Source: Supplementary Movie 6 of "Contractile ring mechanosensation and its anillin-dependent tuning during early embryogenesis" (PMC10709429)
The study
The authors film dividing one-cell embryos in 4D without compressing them, and measure ring closure, ring position and movements of the cell cortex in normal, mutant and RNAi embryos.

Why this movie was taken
It shows one zygote carrying act-2(or295), a semi-dominant temperature-sensitive actin mutation already known to stabilise actin filaments and cause ectopic cortical contractility (embryos from mothers kept at 25 °C overnight). The signal is non-muscle myosin II (NMY-2::GFP), apparently in a heat-type colour scale with brighter colours for more signal. Upper panel: the cell surface nearest the objective ("top surface"), anterior left. Lower left: the division plane of the same embryo seen face-on ("ring en face view"). Lower right: ring outlines and the path of the ring centre, drawn from segmentation; yellow means upward movement and blue downward, up being towards the top surface. Circles and words that appear are the authors' annotations. Volumes (31 slices, 1 µm apart) were taken every 5.6 s. No clock or scale bar is visible in the frames supplied.

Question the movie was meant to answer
Is there any relation between the contractile state of the cortex beside the ring and the ring's movement and position?

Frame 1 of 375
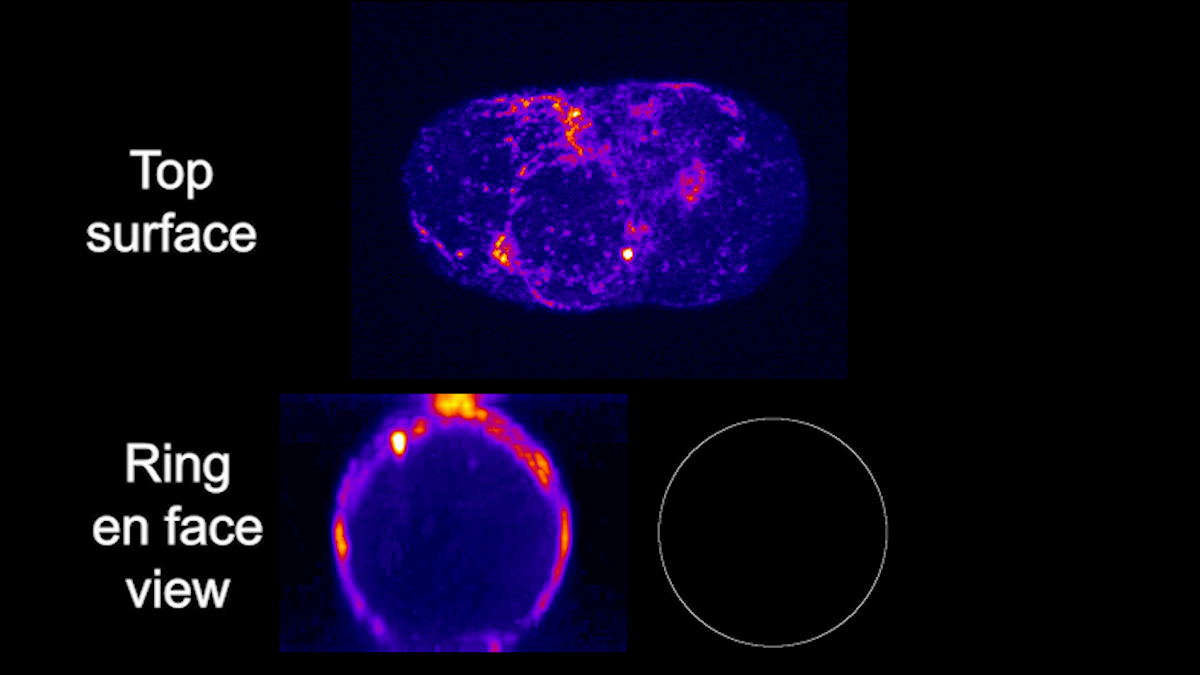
The cell is a one-cell worm embryo starting cytokinesis. Its cortex is a thin actin network under the membrane, pulled on by myosin II (NMY-2). In normal zygotes, spindle signals activate RhoA at the equator, which promotes filament assembly and switches on myosin there. Cortex flows in from both sides, filaments align into a ring, and the ring draws the membrane inward, usually off-centre. The ring is continuous with the neighbouring cortex, so contraction beside it could pull on it or resist it. This mutant tests that link, because its over-stable actin lets contractility flare outside the equator.

At this point the ring has barely closed: face-on, NMY-2 still lines nearly the whole cell circumference, and the segmented outline is a single large circle with no path yet. Myosin is unevenly loaded, with dense clusters on the top side and one shoulder; the weaker far side may partly reflect imaging depth. On the top surface, NMY-2 forms no single clean equatorial band. Clusters and strands surround a rounded, myosin-poor patch next to a shallow mid-cell indentation, and another cluster sits well into the posterior half. This fits ectopic contractility, with the poor patch perhaps being cortex stretched by its contracting borders.

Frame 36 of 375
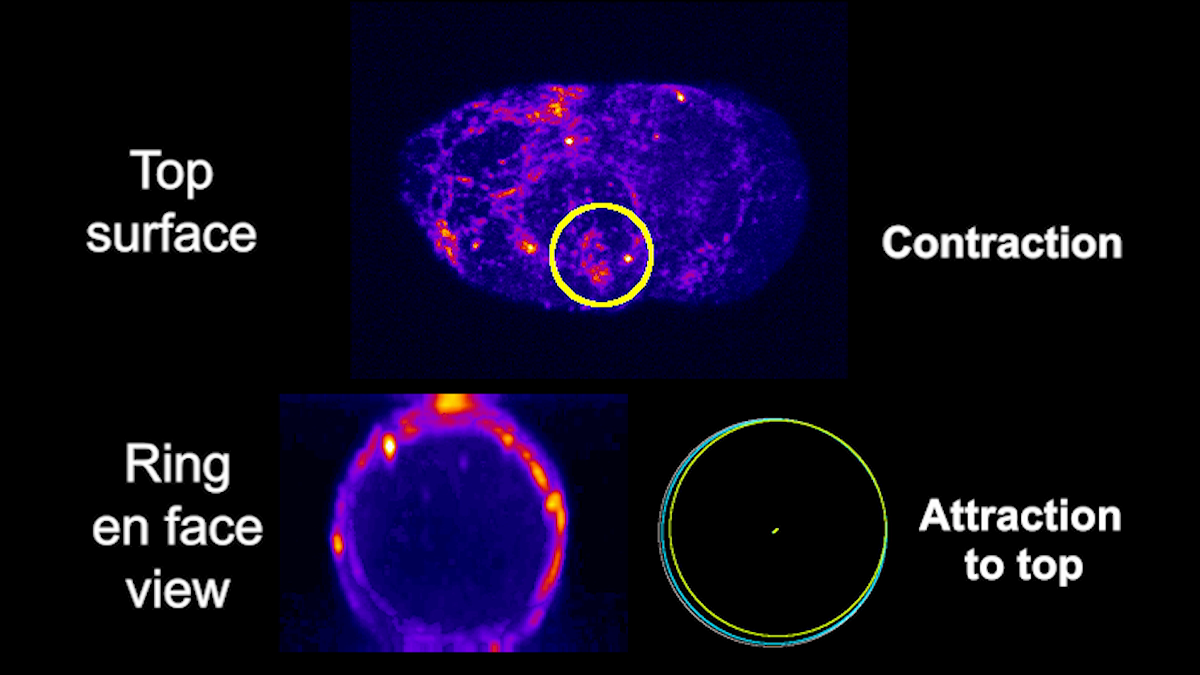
The cortex is contracting in short-lived, local bursts while the ring starts to close unevenly. NMY-2 clusters have gathered within the formerly myosin-poor patch beside the furrow, where the authors mark a contraction, while the posterior cluster has faded. The patch was therefore a temporary state, not a fixed defect. Local RhoA activity probably drives this turnover, with over-stable filaments helping the force spread.

The ring centre first barely moves, then shifts towards the top surface and sideways. The outline's top edge hardly moves: the deep side and one flank fold inward, each by about 9-10% of the starting radius against about 2% at the top, and face-on the inner rim there separates from the cell outline. So "attraction to top" is, for now, closure with the top side anchored. A contracting neighbour could pull the top of the ring outward and hold it back, but intrinsically faster closure on the deep side would look similar. Only two new volumes appear, about 11 s, so one small shift cannot decide.

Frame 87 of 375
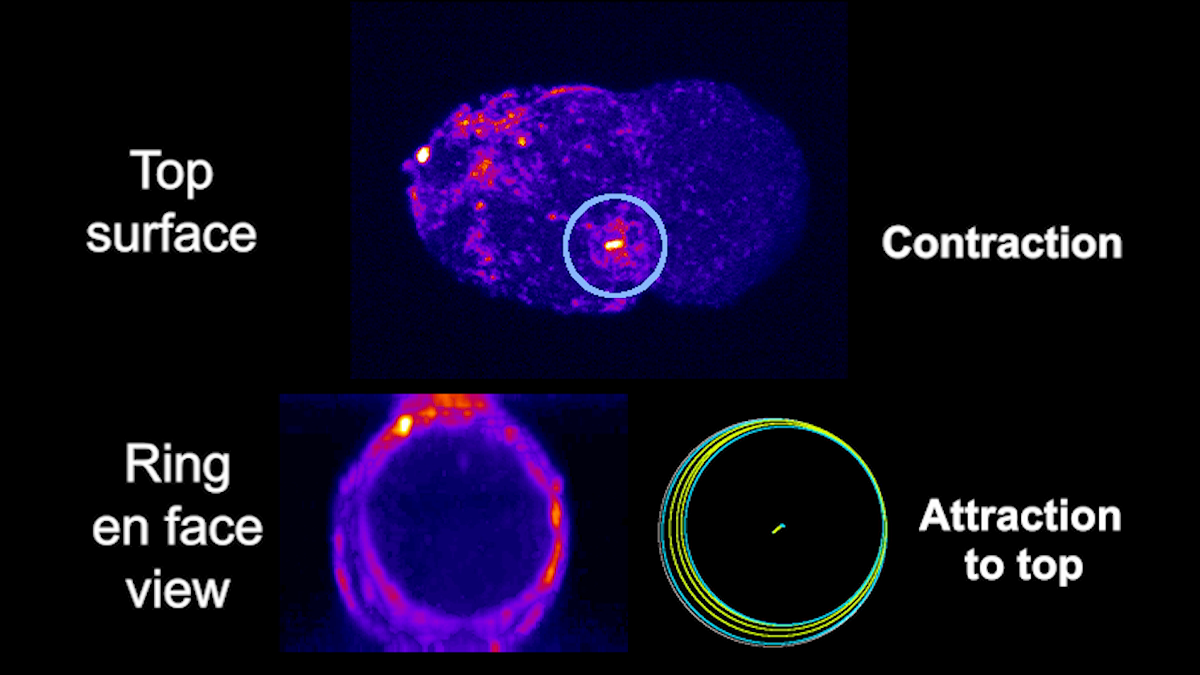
The contraction beside the furrow runs towards completion while the ring's top edge stays held, then lets go. Loose NMY-2 clusters in the marked patch condense into one compact, very bright focus with short strands around it, as expected if myosin gathers the over-stable actin network inward. During the first two new volumes, the ring centre keeps moving towards the top and one flank, because the deep side and opposite flank fold in several times further than the top edge.

In the last of the three volumes (about 17 s in all), the pattern flips: the top edge moves in while the deep side pauses, and the centre of the drawn outline tips slightly downward. Yet the patch is now at its brightest, so the ring starts to turn before any myosin loss shows. NMY-2 has thinned on one top shoulder of the ring. Perhaps the patch has stopped shortening and pulls less, but one small step could be noise.

Elsewhere, the posterior cortex loses its strands and becomes smooth and myosin-poor. Clusters persist anteriorly, an intense spot, perhaps a polar body, appears at the anterior tip, and the furrow deepens. The timing fits a contracting neighbour resisting ingression, without proving it.

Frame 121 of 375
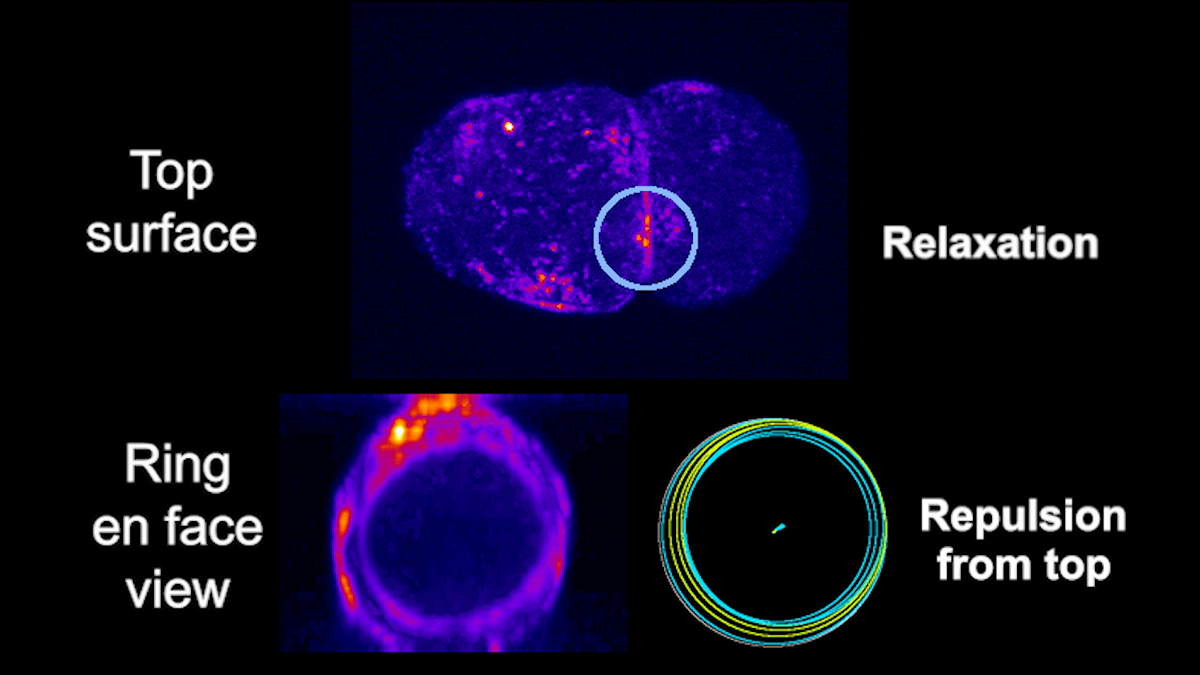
The cortex beside the furrow now gives way, and the ring reverses its asymmetry. The compact NMY-2 focus dims, breaks into small clusters and shifts posteriorly into the division plane, where NMY-2 sharpens into a thin line as the furrow folds. Over these two new volumes (about 11 s), the ring's top edge and formerly anchored flank fold inward, while the opposite flank stalls and the deep side nearly stalls, at least in the first step. The ring centre therefore retraces its path downward and sideways, both in the drawn outline and face-on, so the small earlier dip was a real reversal.

Probably myosin has partly disassembled and the patch's tension has dropped, letting the ring draw that cortex in. But face-on, the top side remains rich in NMY-2, so "relaxation" is not simple myosin loss. A stronger pull from the ring's top could equally drag the focus in, making its movement a consequence.

A small, faint NMY-2 patch appears just across the furrow, on the posterior side of the old focus. Anterior-pole clusters fade while others brighten along one anterior flank, so ectopic contractility is still relocating.

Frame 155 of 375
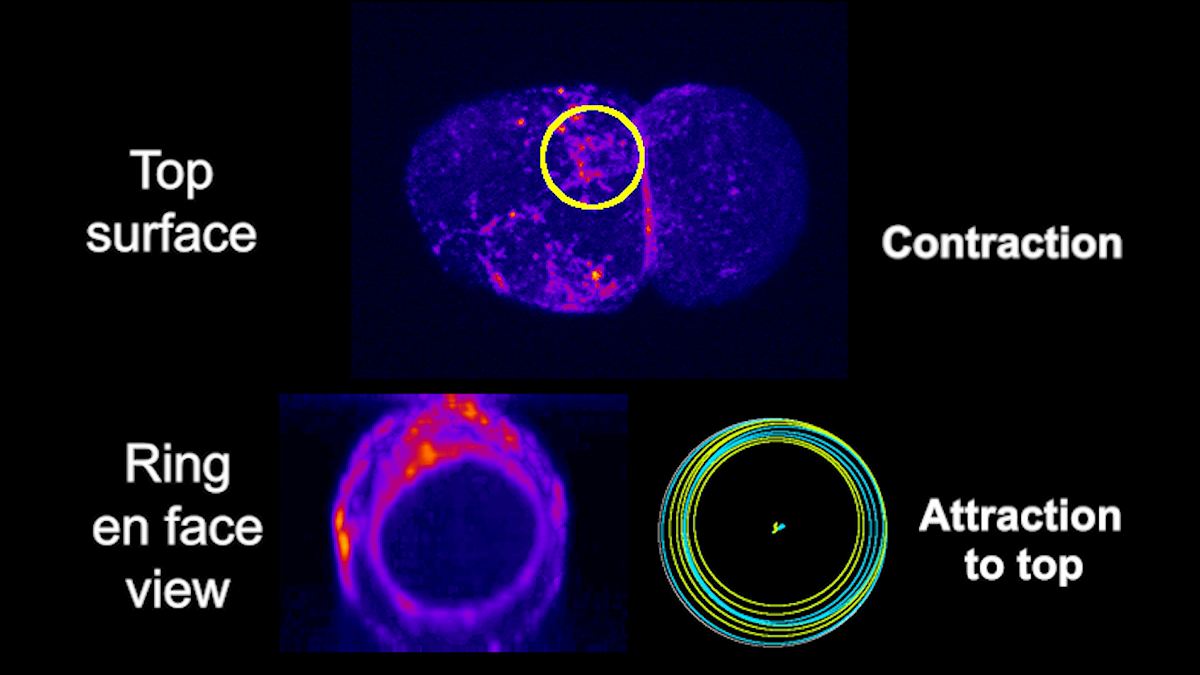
A second patch of cortex becomes contractile beside the furrow, on the anterior side and at a different flank from the first, as the ring stops moving away from the top. NMY-2 gathers there into a loose network of clusters and strands, while the old focus dwindles to a thin furrow line. Face-on, a bright cluster on the top side dims and moves in towards the ring's rim, probably the old focus being folded inward.

Over two new volumes (about 11 s), the drawn outline closes most on its deep side and least at its top edge, so its centre climbs almost straight up. Face-on, however, the top and deep edges fold in about equally and the opening hardly rises. The downward movement has clearly ended, but whether the ring already climbs depends on which view is read. This second cycle therefore supports the idea that contracting cortex holds back the nearby ring only weakly so far.

An unmarked network on the opposite anterior flank also strengthens and forms a bright focus, so both patches may pull together. The faint posterior patch beside the old focus is still present at first, then fades, leaving the posterior cortex quiet.

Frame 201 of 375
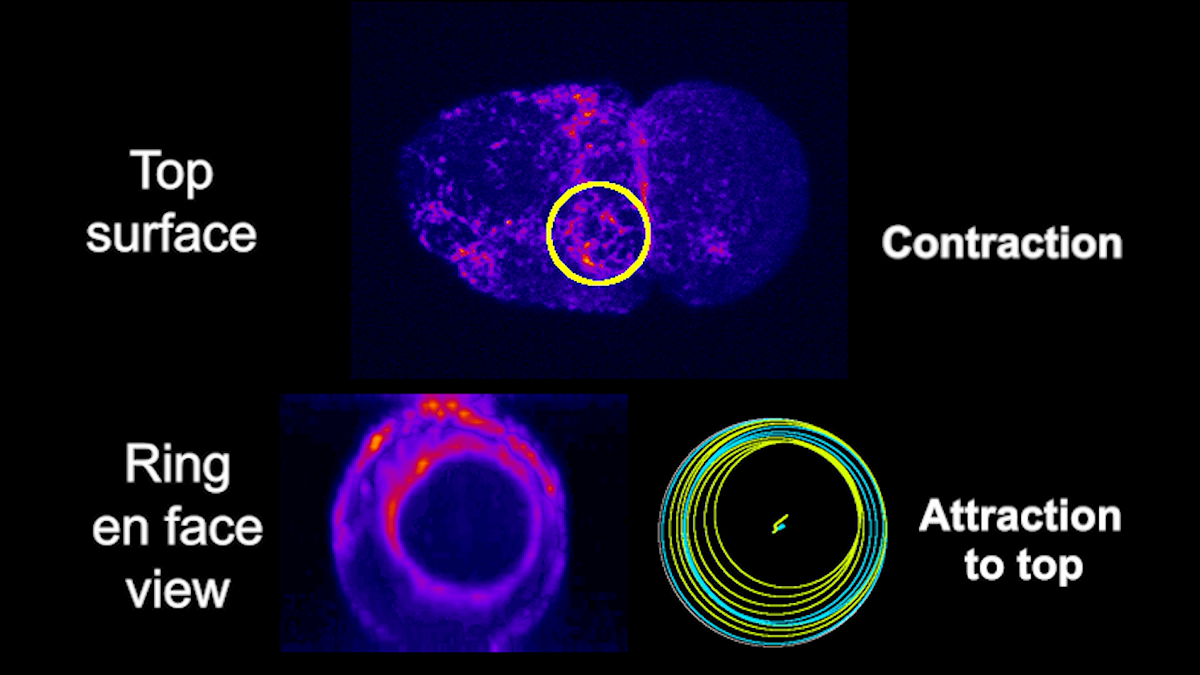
The cortex keeps pulling at changing sites beside the furrow, and the ring keeps closing against a held top edge. On the anterior side, the marked NMY-2 network shifts towards the flank and leaves thinner cortex behind. The opposite network loosens into clusters nearer mid-surface, where the authors now mark the contraction. Over two new volumes (about 11 s), the deep side and one flank fold in while the top and other flank nearly stall. The centre therefore climbs towards the top and sideways, in the drawn outline and face-on alike, which makes this the clearest match yet between contraction and upward movement.

The contraction's change of site may be new assembly, transport, or both. The surface as a whole drifts little around the circumference during these steps: a bright NMY-2 cluster on one shoulder of the outer rim stays put between the two volumes. Remodelling at each site therefore probably explains most of the relocation so far.

NMY-2 enriches on the ring's ingressing flank, so stronger local ring pull could contribute, yet the NMY-2-rich top stalls, as resistance predicts. A faint posterior cluster also gathers, ending that side's quiet.

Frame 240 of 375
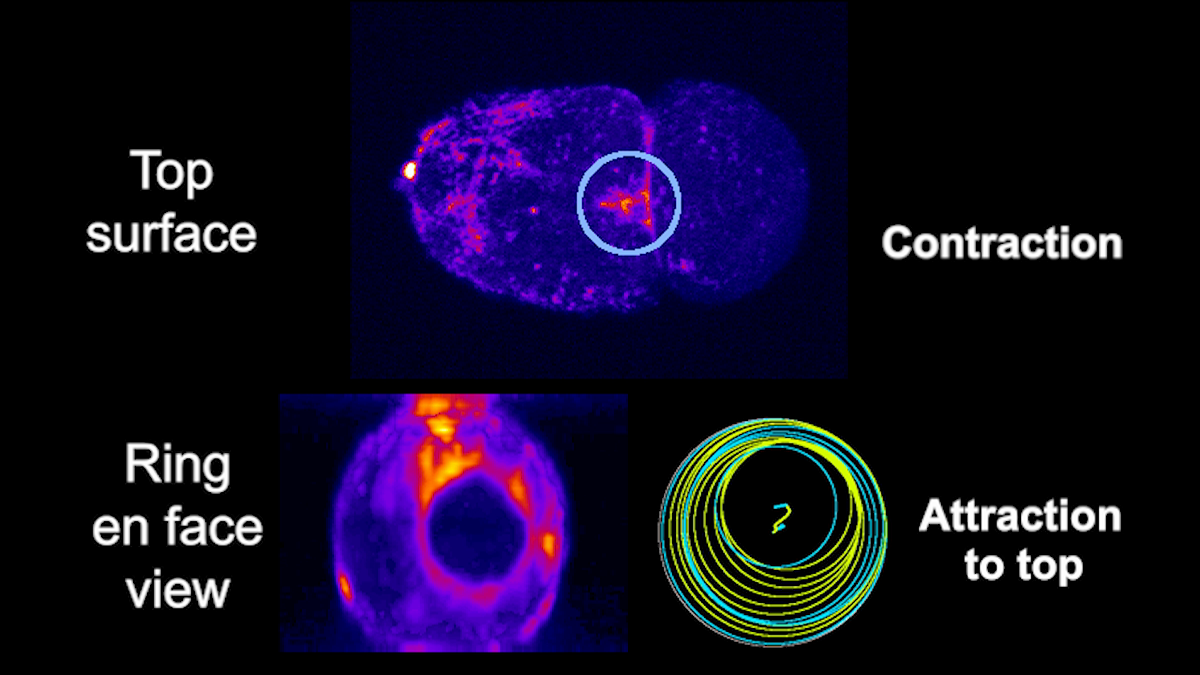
The third contraction beside the furrow compacts the cortex and then begins to yield, as the first did. NMY-2 in the marked patch condenses from scattered clusters into a star-shaped focus over three volumes (about 17 s), then moves posteriorly to join the furrow line.

The two records of the ring part company. The drawn outline holds its top edge and climbs for two steps, then swings sideways and dips slightly in the third. Face-on, the opening climbs only in the first step, and its top edge already folds in during the second, while the patch is still condensing. Both show the top yielding by the end, but the face-on view puts the reversal one volume earlier, so holding by the patch is not complete even at strong contraction.

Face-on, NMY-2 now bridges the surface and the ring's top shoulder, and the rim looks angular there. This suggests a continuous, tense network, though it could equally pull the ring outward or be drawn inward.

Anterior and posterior surfaces drift together around the circumference, by about 5% of the cell's width per volume, carrying the unmarked network over one flank, and then stop. In uncompressed zygotes, flow from the ring's faster-closing edge to its slower edge is known (PMC12013513), while strong whole-cortex rotation is mainly induced by compression (PMC6803361). The posterior cluster mostly disperses. The intense spot reappears at the anterior tip, perhaps a polar body or ectopic contraction.

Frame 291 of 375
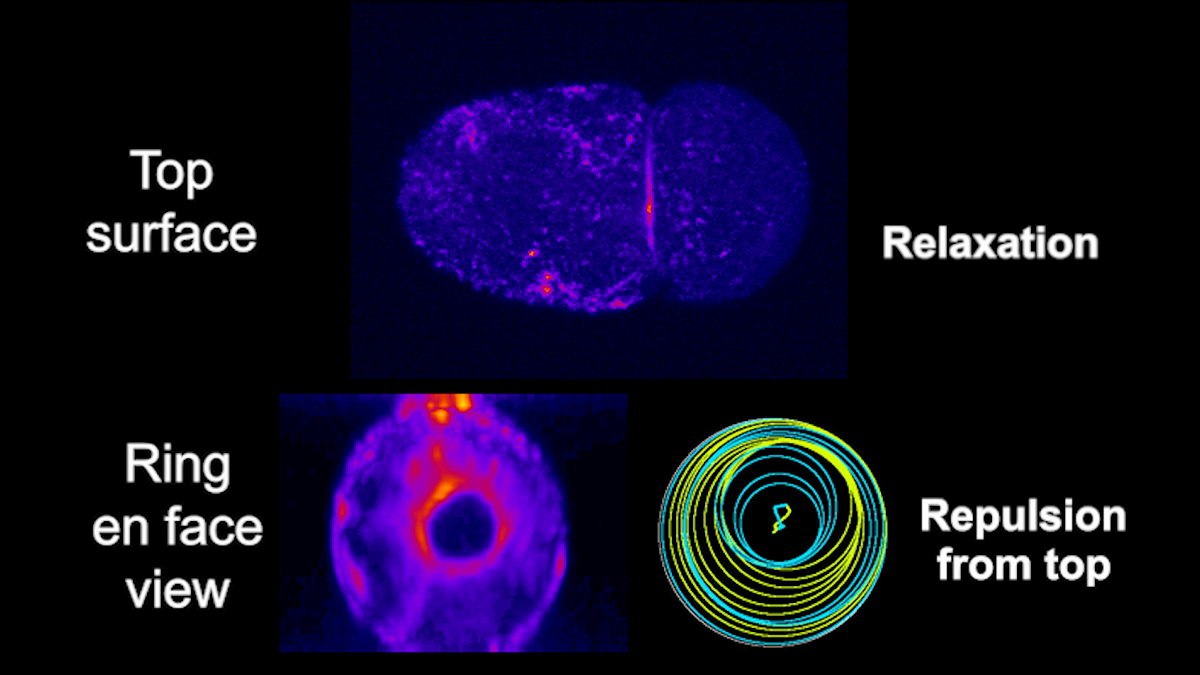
The third contraction now relaxes as the ring shrinks to about a third of its starting diameter. Over three new volumes (about 17 s), the star-shaped NMY-2 focus fades where it sits beside the furrow, while NMY-2 in the division plane becomes one thin, continuous line. The ring also loses its angular shoulder, as expected if an outward pull there has ended.

How far the ring leaves the top depends on the view. In the drawn outline, the top edge and flanks fold inward while the deep side almost stops, so the centre moves steadily down. Face-on, the opening moves down only in the first step; then the deep side and one flank close faster and the centre creeps back up, although the patch is still fading. Release of the top at the start of relaxation is therefore well supported, continued "repulsion" much less so.

The NMY-2 bridge between surface and ring stays bright during the first two steps and dims only later. Falling tension beside the furrow, rather than loss of the bridge, may permit the release, but stronger pull by the NMY-2-rich top remains possible.

Elsewhere, anterior clusters thin, and the surface drifts slowly back the other way: a persistent punctum and the posterior texture now move opposite to the earlier drift. A steady one-way rotation does not explain this. The anterior-tip spot moves against the returning cortex, then disappears, so it probably is not carried by it.

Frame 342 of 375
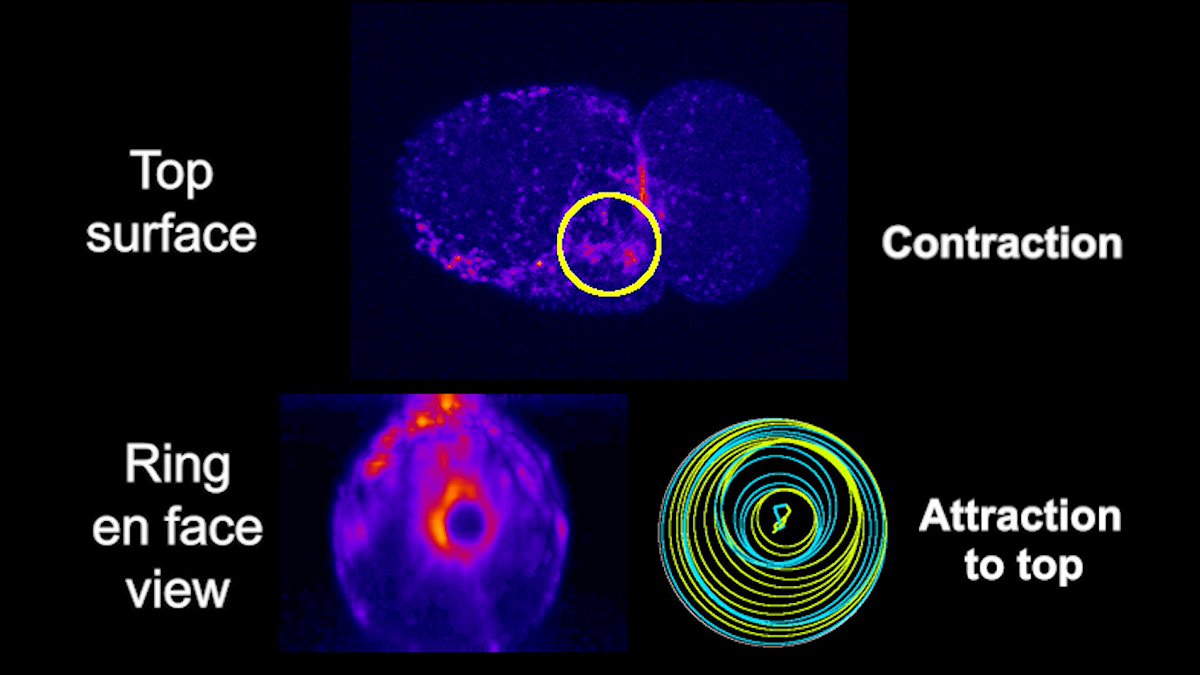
A fourth contraction starts beside the furrow, and the small ring moves towards the top again. Over three new volumes (about 17 s), NMY-2 spread along one anterior flank gives way to a loose network further onto the top surface, where the authors mark contraction from the second volume. It has not condensed into a focus, so this is probably an early stage.

The ring's top first keeps folding inward, then slows and stalls once the patch is present, while the deep side continues. The drawn centre rises by about 7% of the starting radius in two steps, as much as in the first contraction and, for a ring now a quarter of its starting diameter, more than a fifth of its own radius; face-on it rises less but also upward. A small, loose patch thus accompanies a sizeable shift.

NMY-2 forms an intense crescent along the ring's top and one flank. Face-on, that flank is first held, then sweeps inward, so local ring pull could contribute, although myosin amount alone does not predict motion.

A posterior network also flares directly across the furrow and fades again, so the cortex on both sides may be pulling. Both surfaces drift around the circumference in the same direction as while the third contraction built up, a second reversal. The furrow tilts, its patch-side end shifting posteriorly, which a simple pull towards the anterior patch would not explain.

